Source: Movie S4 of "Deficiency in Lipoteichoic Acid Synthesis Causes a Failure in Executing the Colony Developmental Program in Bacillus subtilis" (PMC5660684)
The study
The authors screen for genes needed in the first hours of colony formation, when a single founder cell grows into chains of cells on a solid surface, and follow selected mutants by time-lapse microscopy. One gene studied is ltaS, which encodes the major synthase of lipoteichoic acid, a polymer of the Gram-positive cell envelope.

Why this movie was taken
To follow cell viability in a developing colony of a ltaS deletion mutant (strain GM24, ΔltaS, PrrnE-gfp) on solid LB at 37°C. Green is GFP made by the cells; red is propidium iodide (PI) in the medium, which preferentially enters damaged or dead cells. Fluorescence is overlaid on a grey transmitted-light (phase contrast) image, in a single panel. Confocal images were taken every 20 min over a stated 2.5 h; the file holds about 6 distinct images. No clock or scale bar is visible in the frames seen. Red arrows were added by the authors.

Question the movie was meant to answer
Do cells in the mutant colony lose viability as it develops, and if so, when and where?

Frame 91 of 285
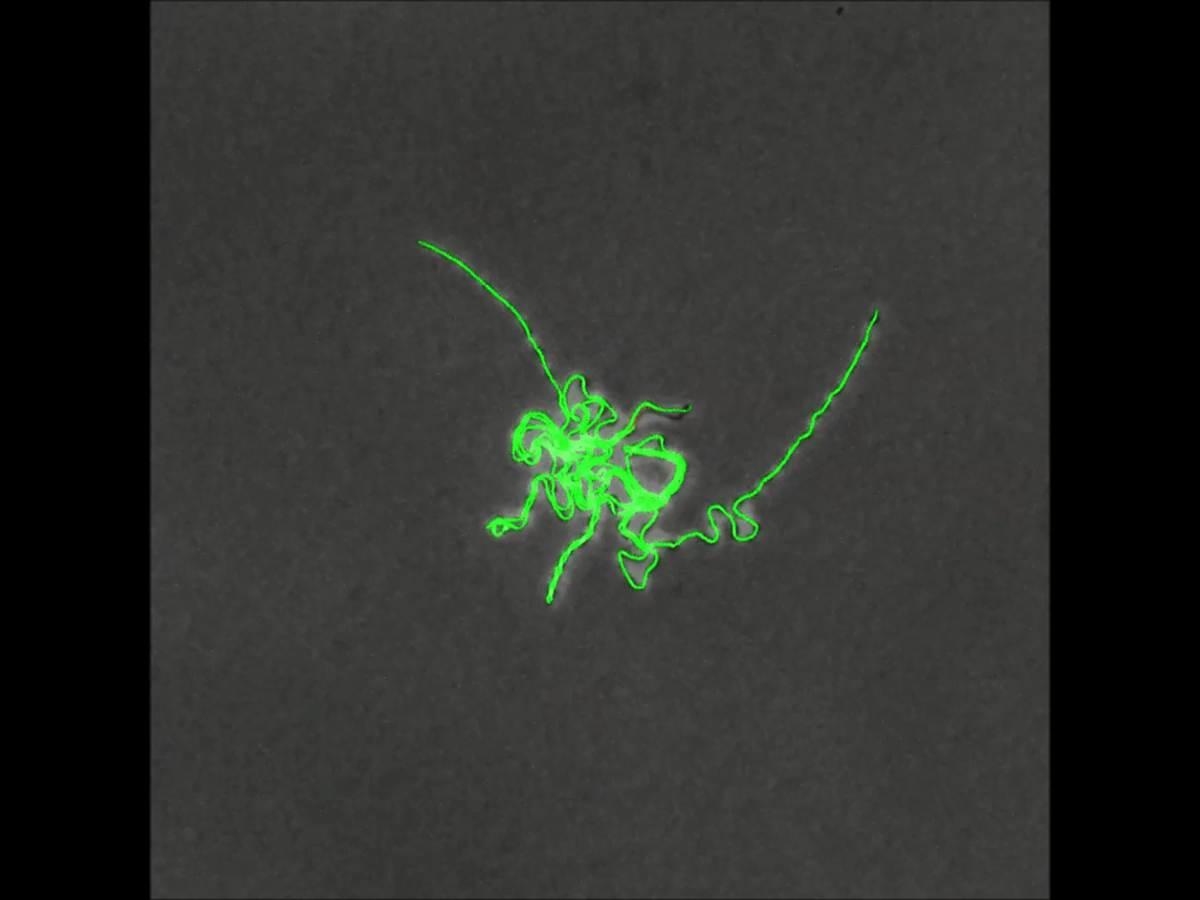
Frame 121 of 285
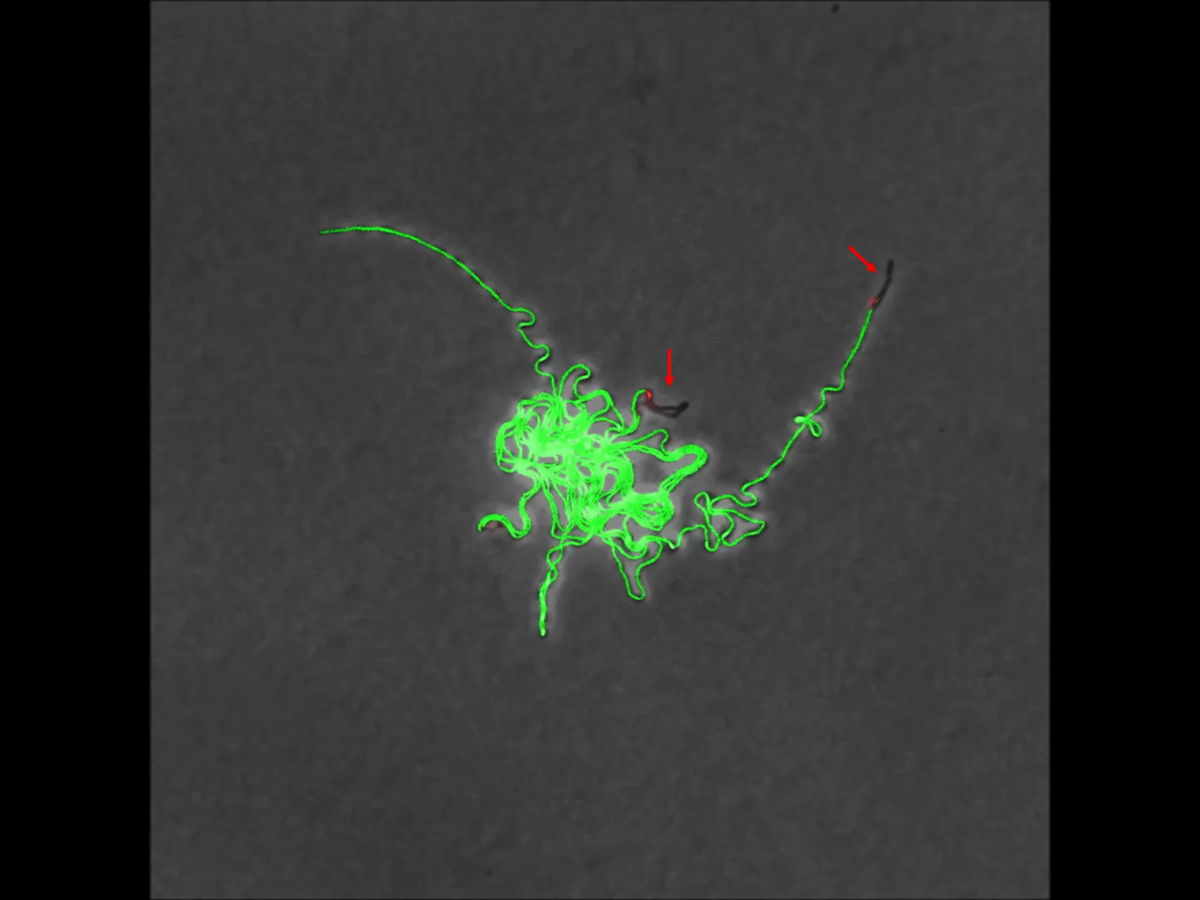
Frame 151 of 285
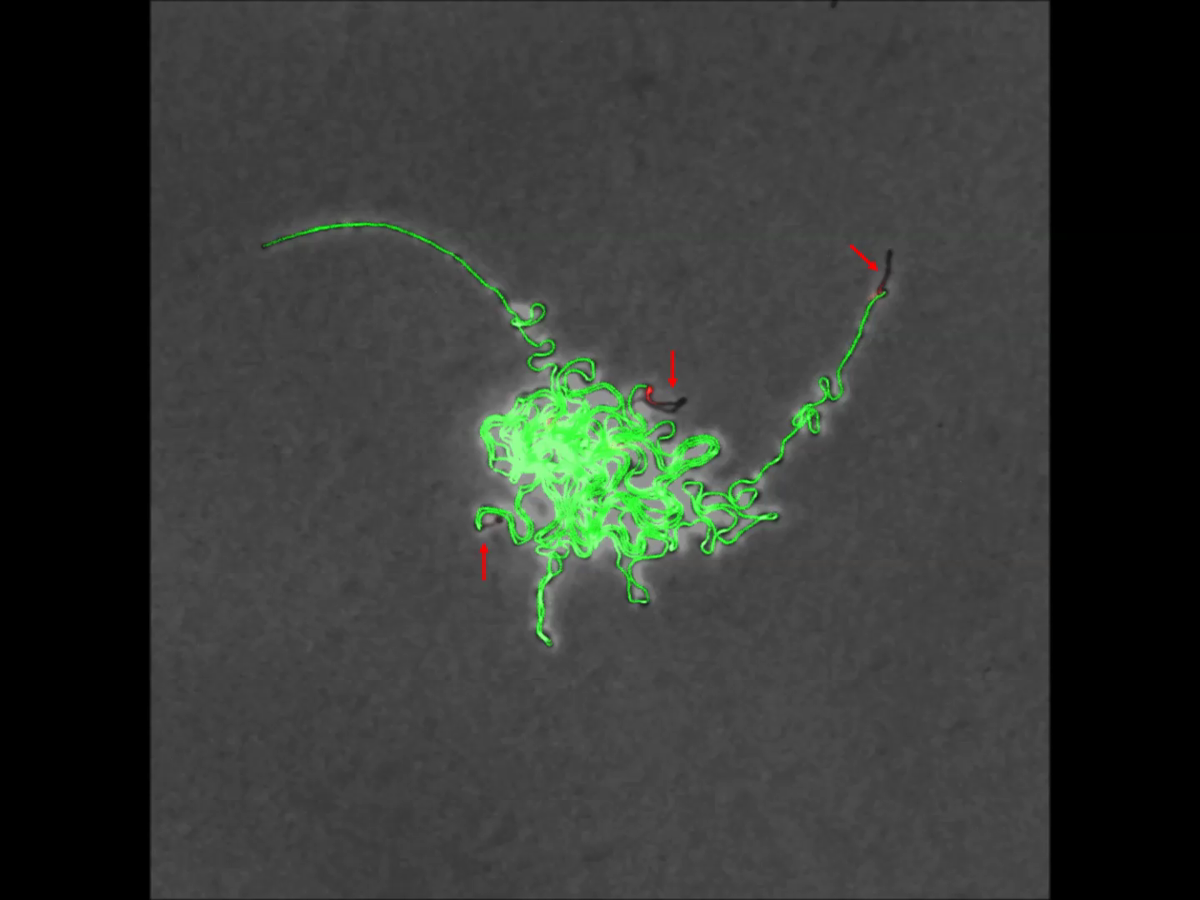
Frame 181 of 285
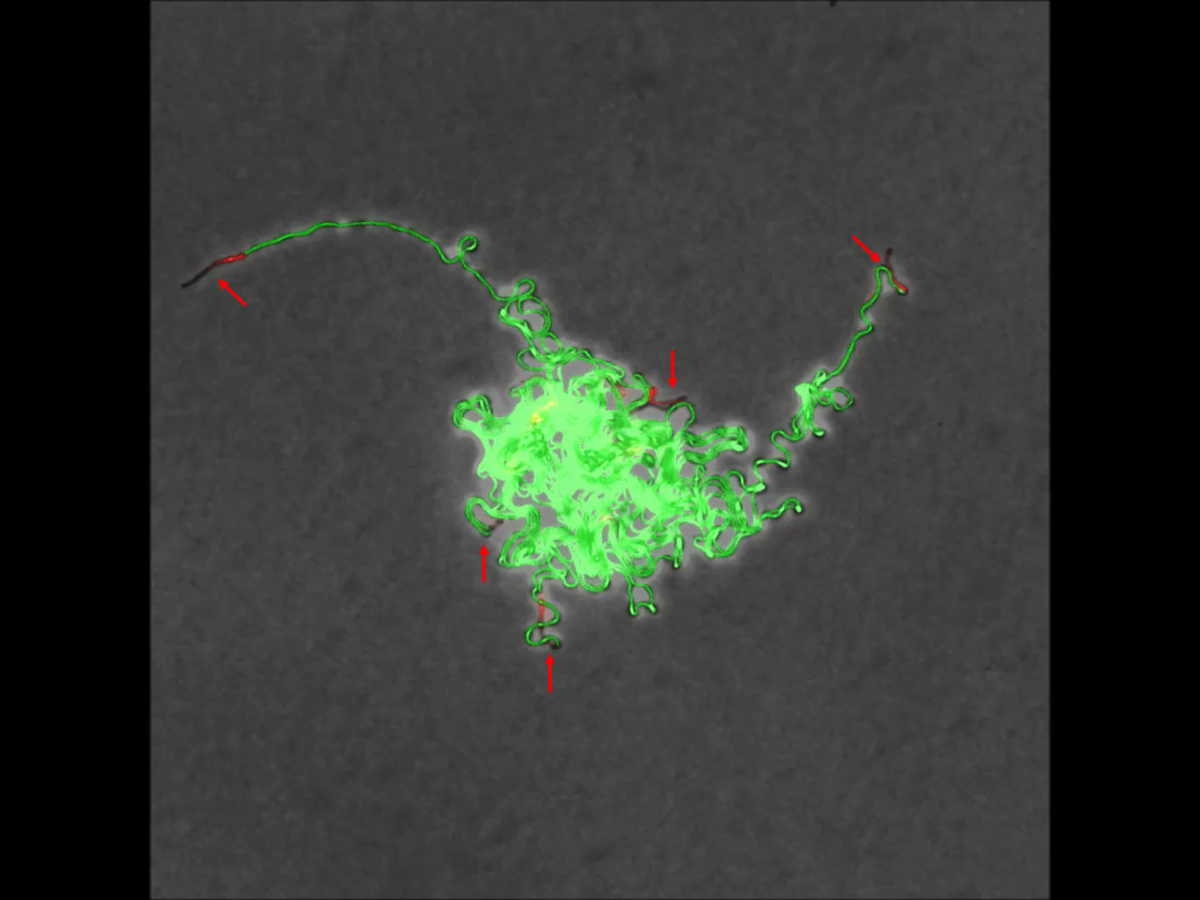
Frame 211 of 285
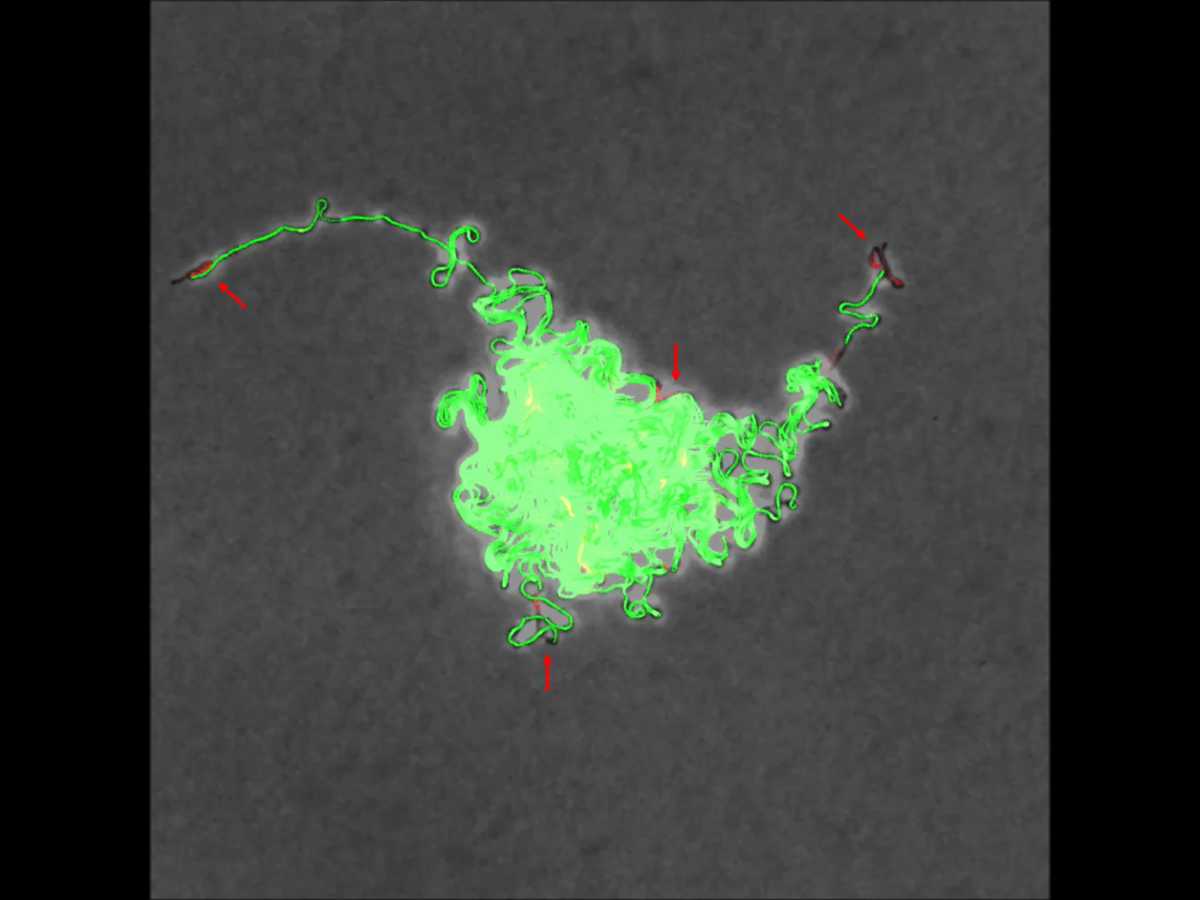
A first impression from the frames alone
Arm advance nearly stops once the tip is dead, while living cells behind fold against it. Seen: the first dead tip barely moves after frame 121 and the other after 181, although each arm advanced well while its tip held GFP; new loops or a hairpin form behind each. Inference: dead cells may act as anchors that turn outward growth into buckling and change colony shape. Loss of tip elongation, known from wild-type arms of the same study, could also suffice, and living arms buckle too.

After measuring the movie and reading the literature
Dead chain tips stay put; living cells fold
In this mutant colony both long chains stopped gaining reach once their end cells were seen dead, while living cells behind kept folding, but mutant chains can also stall while their tips still look alive, so it is untested whether the dead cells hold the chains back.

Colonies of a Bacillus subtilis mutant lacking LtaS spread by long chains, the arms, whose end cells often die. The test that would decide whether a dead end holds an arm back - killing a tip against cutting it away - is not in these movies. What follows is therefore description plus inference.

Seen: in 2 of 2 long arms the dead end nearly stopped. After drift removal the left end moved 59-92 px per 20 min in its last five intervals before it was seen dead, and 6 px in the one interval after. The right moved 45-76 px, about 51 px in the interval when it died, then 1-4 px. A third, lower arm agrees by eye, though it had already slowed to 14 px while green. Two other arrowed sites were not measured. Movies S7 and S3 repeat the immobile dead end.

Living cells behind do fold, but their front behaves differently from case to case. Of three living/dead junctions, one moved on about 59 px and apparently folded the corpse beside it, one slowed to about 21 px and rose as a hairpin alongside the dead strand, and one hardly moved. There is no general rule here that the living front passes, or is stopped by, the corpse.

Several measurements speak against death as the start of the stall. Both arms measured in Movie S7 slowed before PI was seen, one from 65 to 16 px per 15 min with a green tip. One of two ends in Movie S3 was nearly still long before it was marked dead. The left arm of this movie is the exception: no stall before death at 20 min sampling. Folding is not specific either: three wild-type living arms loop while advancing, with 14 of 15 steps at 55-115 px, and loops predate visible death in the left arm here. The paper says that mutant chains curl without edge death and shows it (Fig 5C; Fig S4C).

The likeliest account is that tip cells supply most extension (Fig 5A,B), so their stalling or death removes the engine, and friction makes the rest buckle, as published for B. subtilis chains (PMC6533293). Anchoring may add to this; it is untested. The source paper already claims that tip death limits extension, and Fig S4B shows a fixed dead tip with a hooked living chain. New are only the before-and-after steps and the closer look at the folds. Interest is low to modest.

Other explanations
(1) Dead tip as a drag anchor that itself turns growth into buckling, as the main cause: about 15-20%. For: fixed end with folds behind it in 3 of 3 M4 arms looked at (2 measured); 2 of 3 living/dead junctions slowed or stayed; Fig S4B. Against: no cut-tip control; loops predate death; the M4 left junction advanced; ΔltaS chains curl with no death seen at the edge (text; Fig 5C third arm; Fig S4C). (2) Stall first, death later, both from the envelope defect: about 40% as a contributor (overlaps the best explanation). For: slowing before visible death in both M7 arms, 1 of 2 M3 ends and the M4 lower arm. Against: M4 left arm moved 60 and 89 px in the last two intervals before it was seen dead; M4 right cannot be resolved at 20 min. PI and GFP may also report death late. (3) Drift or repeated frames: excluded as the cause. (4) General slowing of the colony: unlikely alone, as the left arm moved 60 and 89 px while the right was stopped. Light or PI as a contributor to death is not excluded; wild type with PI is reported and shown without such death (Fig S4A).

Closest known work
PMC5660684 (opened; source): same event, and tip death limiting extension is its own claim; it gives no tip kinetics and no mechanics of the dead end. PMC6533293 (opened in passages): local buckling of growing B. subtilis chains by friction, also in extended arms; living chains, no dead ends in the passages read. Left as new: only tip steps before and after death, and the fold of living chain and corpse at a fixed end. Mamou et al. 2016 (tip eradication): not found by search, known only through the source paper. PMC5863959 (search result only, not opened): local cell death triggers biofilm wrinkles, at a larger scale. PMC13506060 (search result only, not opened): chains buckle in liquid crystals.

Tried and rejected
Automatic tip finding failed after death because of added arrows and clipping; right-arm values come from stabilised crops, lower-arm ones stay visual. M7 tip positions were read by eye from zooms, then drift-corrected. My first reading, that the living front keeps its speed past the corpse, holds in only 1 of 3 junctions and was dropped as a general claim. Contour length was not measured because chains overlap, so continued growth is judged from folding. No scale bar in the movie, so pixels only. Searches for dead tips as anchors found no direct match, but reach only titles and abstracts of open papers.

